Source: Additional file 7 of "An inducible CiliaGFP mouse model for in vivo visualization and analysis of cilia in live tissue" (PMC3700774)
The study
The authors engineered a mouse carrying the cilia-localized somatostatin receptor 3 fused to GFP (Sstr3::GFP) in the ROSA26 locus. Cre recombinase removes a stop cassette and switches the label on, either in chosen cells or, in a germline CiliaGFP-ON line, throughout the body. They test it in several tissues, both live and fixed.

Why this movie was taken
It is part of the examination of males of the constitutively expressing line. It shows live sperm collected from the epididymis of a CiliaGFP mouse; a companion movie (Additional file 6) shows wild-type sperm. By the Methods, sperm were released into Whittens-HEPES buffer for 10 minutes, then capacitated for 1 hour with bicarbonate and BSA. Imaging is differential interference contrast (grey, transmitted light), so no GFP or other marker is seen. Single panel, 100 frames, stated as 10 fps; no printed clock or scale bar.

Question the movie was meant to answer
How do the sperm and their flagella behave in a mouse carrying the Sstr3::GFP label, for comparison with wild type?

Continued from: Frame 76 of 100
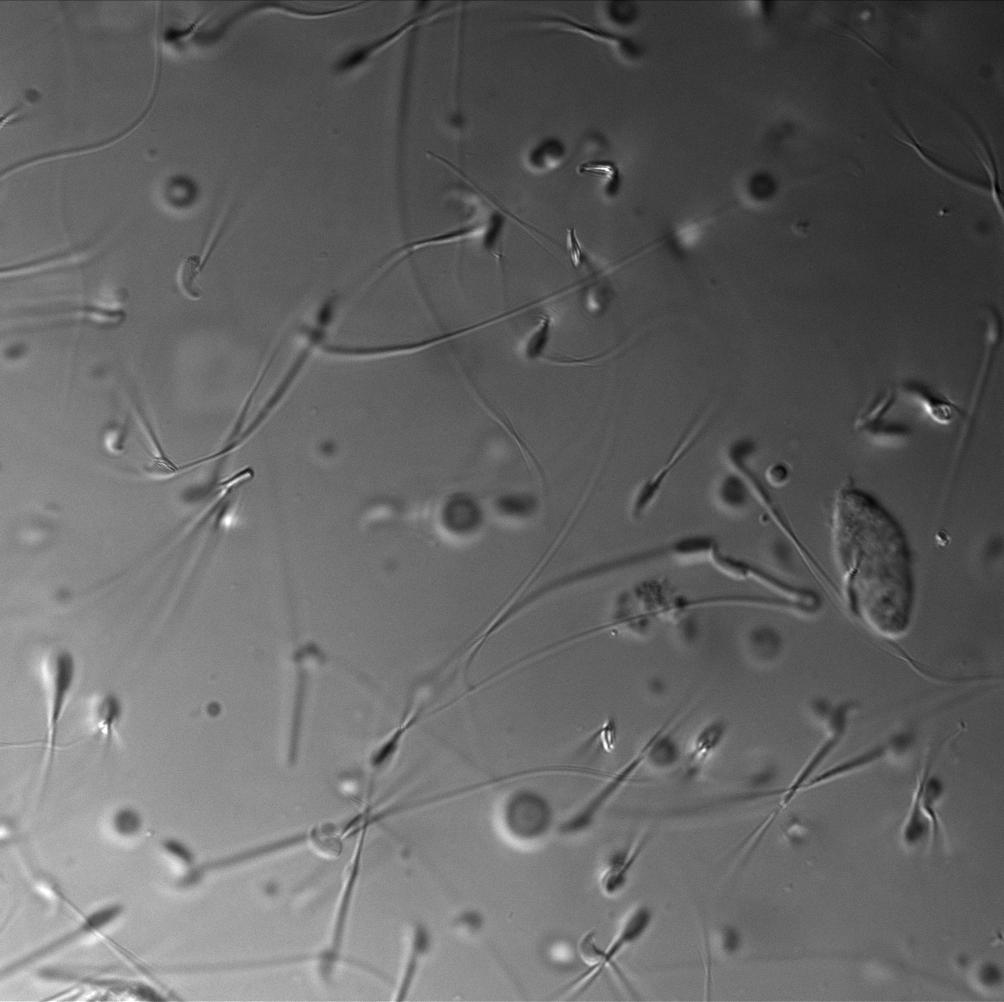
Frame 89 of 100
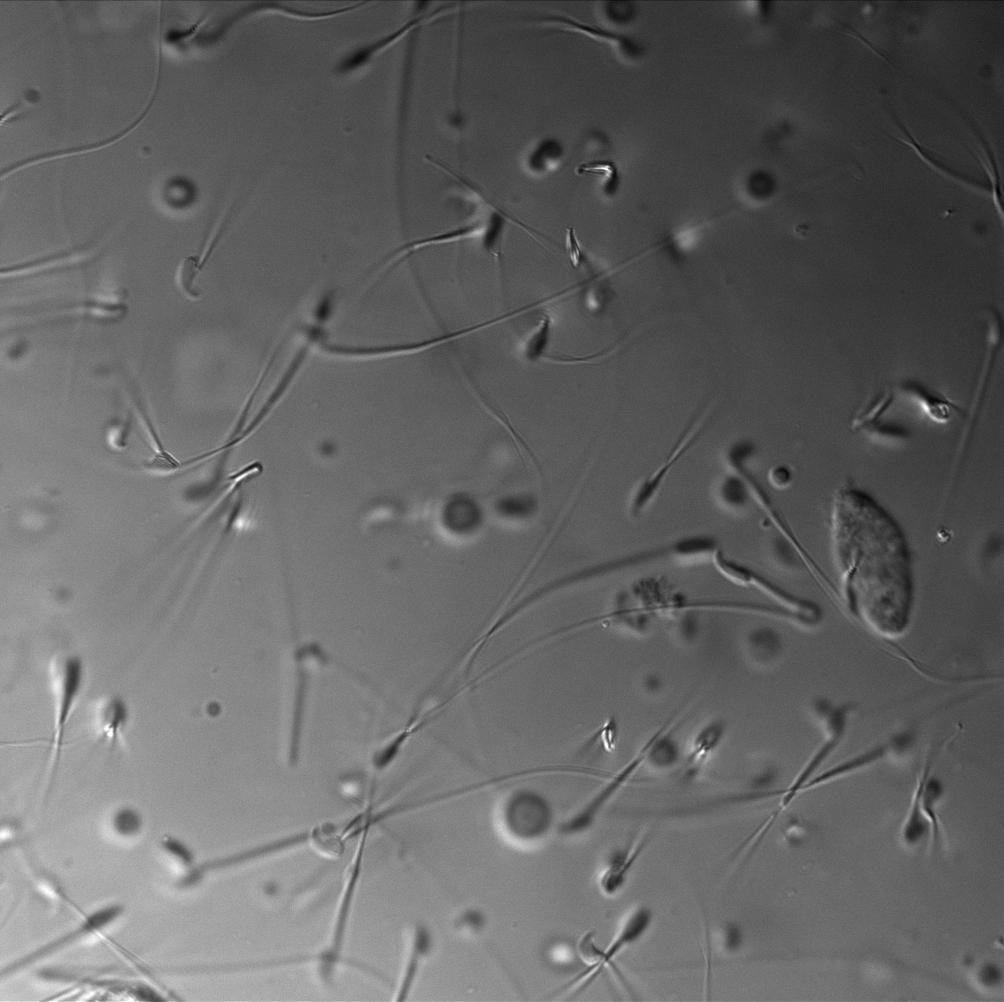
With the free swimmer gone, the field is almost motionless again. The pair holds its new orientation, drifting by less than a head length, and its fanned tails keep the same outline; other doubled tails also repeat their shape after nearly 9 s. Cells shifted by the swimmer stopped once it had passed, so that movement was passive. The thin arc beside the pair fades after about frame 77, which fits the departing swimmer's tail. No new cell swims through.

The granular-clump cell still beats, so its dynein has ATP and the medium permits movement; in mouse sperm, ATP comes from oxidative phosphorylation in the midpiece and glycolysis in the principal piece (PMC9445201). It dips steeply at about frames 80, 83, 86 and 88 and rises at 78, 82, 85 and 87. The fold now stays open by roughly 20–35° and never straightens, so the bend is probably structural rather than a phase of the beat. The head meets its neighbour's outline in each raised pose and swings clear in each dip, so the two are not stuck together. The sperm near the far end of this tail keeps rocking, by its own beat or the tail's pull.

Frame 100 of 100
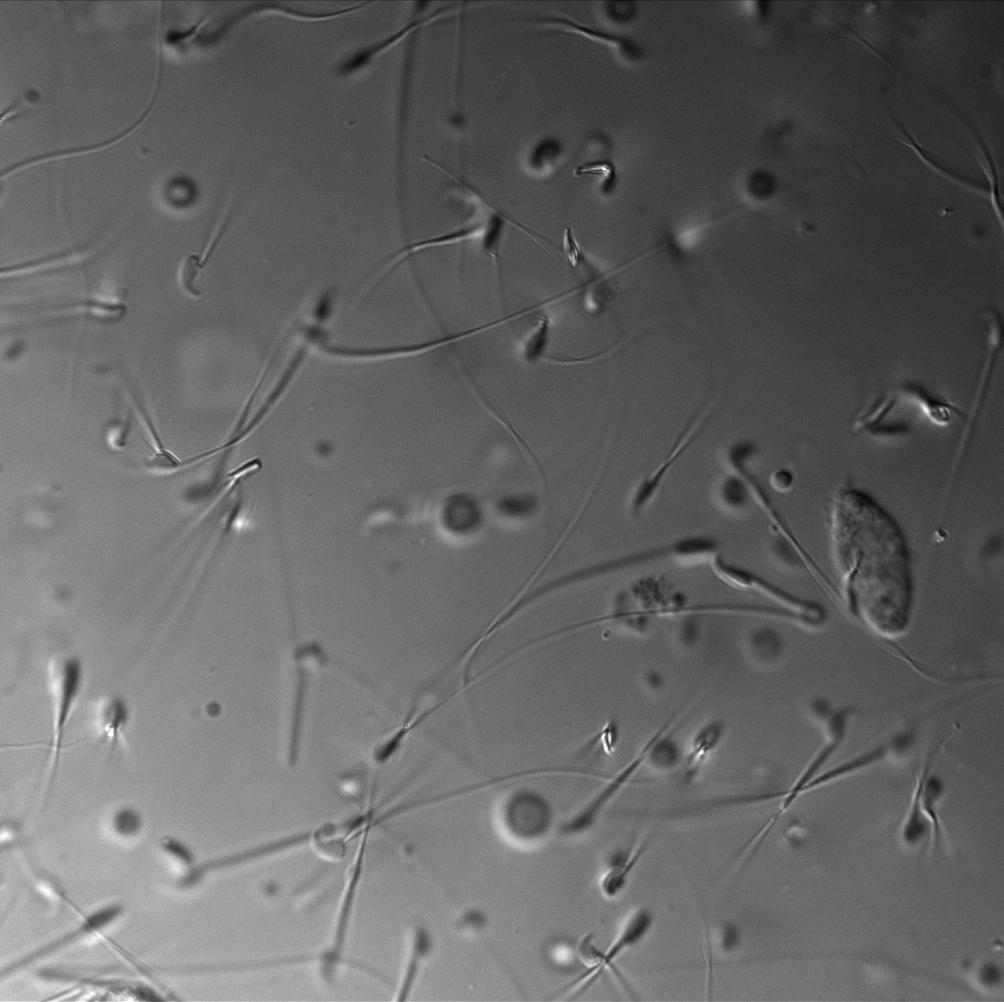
The population ends in the same state: nearly all sperm lie still, and no new swimmer appears in this last nominal 1.1 s. Doubled tails keep exactly the outlines they had earlier, which fits motionless flagella tilted through focus. Small free particles still jiggle while most heads hold position, so the medium is fluid and the heads are probably attached.

The granular-clump cell continues to swing. It dips at frame 94, is raised at 96 and 98, dips between them and again at 99, and is raised at 100. Its tail arches in the dips and flattens in the raised poses, so active bending of the flagellum beyond the fold probably drives the swing, while the midpiece limb stays straight. The fold remains open throughout, and its head meets and leaves the neighbour's outline with each swing.

Overall, this CiliaGFP male built hooked heads and long flagella, and at least two cells, both hairpin-folded, clearly moved under their own power; one swam freely. The stillness of the rest cannot be assigned to the transgene, to cell death or to handling from this movie alone.

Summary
Mouse sperm swim when axonemal dyneins slide the 9+2 doublets, sending bends along the tail; in other work, bicarbonate-driven cAMP signalling and calcium entry through CatSper modulate this beat. Over a nominal 9.9 s, most sperm here showed no visible beat. Many tails look doubled, but they keep the same outline in every frame and reverse contrast at the crossing, as a still flagellum tilted through focus would.

One folded sperm entered at about 2 s and swam across the field at about five head lengths per second, with yaw and head-profile changes suggesting rolling. Loosely held neighbours shifted or turned as it passed and then stopped, including a pair tipped at about 6 and 6.9 s. Its head left the field at about 7 s. Beside the granular clump, a hairpin-folded sperm swung throughout, dipping every 0.2–0.4 s as sampled. Its fold, nearly closed at first, opened to about 30° at 7.4 s and then stayed open by roughly 20–35° while the swing continued to the end.

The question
The movie answers the question partly. Sperm from this CiliaGFP male have hooked heads and long flagella (frame 1), one folded cell beats in place throughout, and one swims freely (about frames 20–70; clearest from 33 to 66). The genotype is therefore compatible with flagellar assembly, bending and propulsion in some cells.

Most cells, however, are still. In the wild-type companion movie (Additional file 6) many heads are also held in clusters, yet nearly every flagellum changes shape from frame to frame. By one motion threshold, over 99% of the visible structure moves there, against about a quarter here when the swimmer is absent. This suggests much lower motility in this sample, but with one movie each and a far denser wild-type field, the transgene, handling and cell death cannot be separated. Neither movie resolves beat frequency reliably at 10 fps, and DIC does not show whether Sstr3::GFP reaches the tail. Blinded counts of motile sperm from several males, with a viability stain, would settle it.

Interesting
1. The free swimmer and the clump cell, the two clearest movers, both carry a hairpin fold, and the clump cell's bend has a rounded swelling. This resembles Odf4-null sperm, whose hairpin holds a retained cytoplasmic droplet; there, detergent removed the droplet and the tails became rather straight (PMC9941515). Hairpins also occur in wild type and increase in dilute medium, so the cause is open. I am confident of the folds, not the cause. Test: count folds and droplets in both genotypes across osmolarities, and repeat the detergent assay.

2. The folded swimmer travels fold first and seems to roll, and the clump cell's midpiece limb stays straight while the tail beyond it bends. The principal piece alone probably supplies the force. Progress is clear; rolling is moderately sure. Test: track folded and straight sperm in three dimensions at 100 fps or more.

3. The still cells are displaced only when the swimmer passes, so they seem loosely held and inactive rather than pinned while beating. Confidence is high for stillness, low for its cause. Test: add a membrane-permeant cAMP analogue and stain for viability; living but unactivated cells should begin to beat.

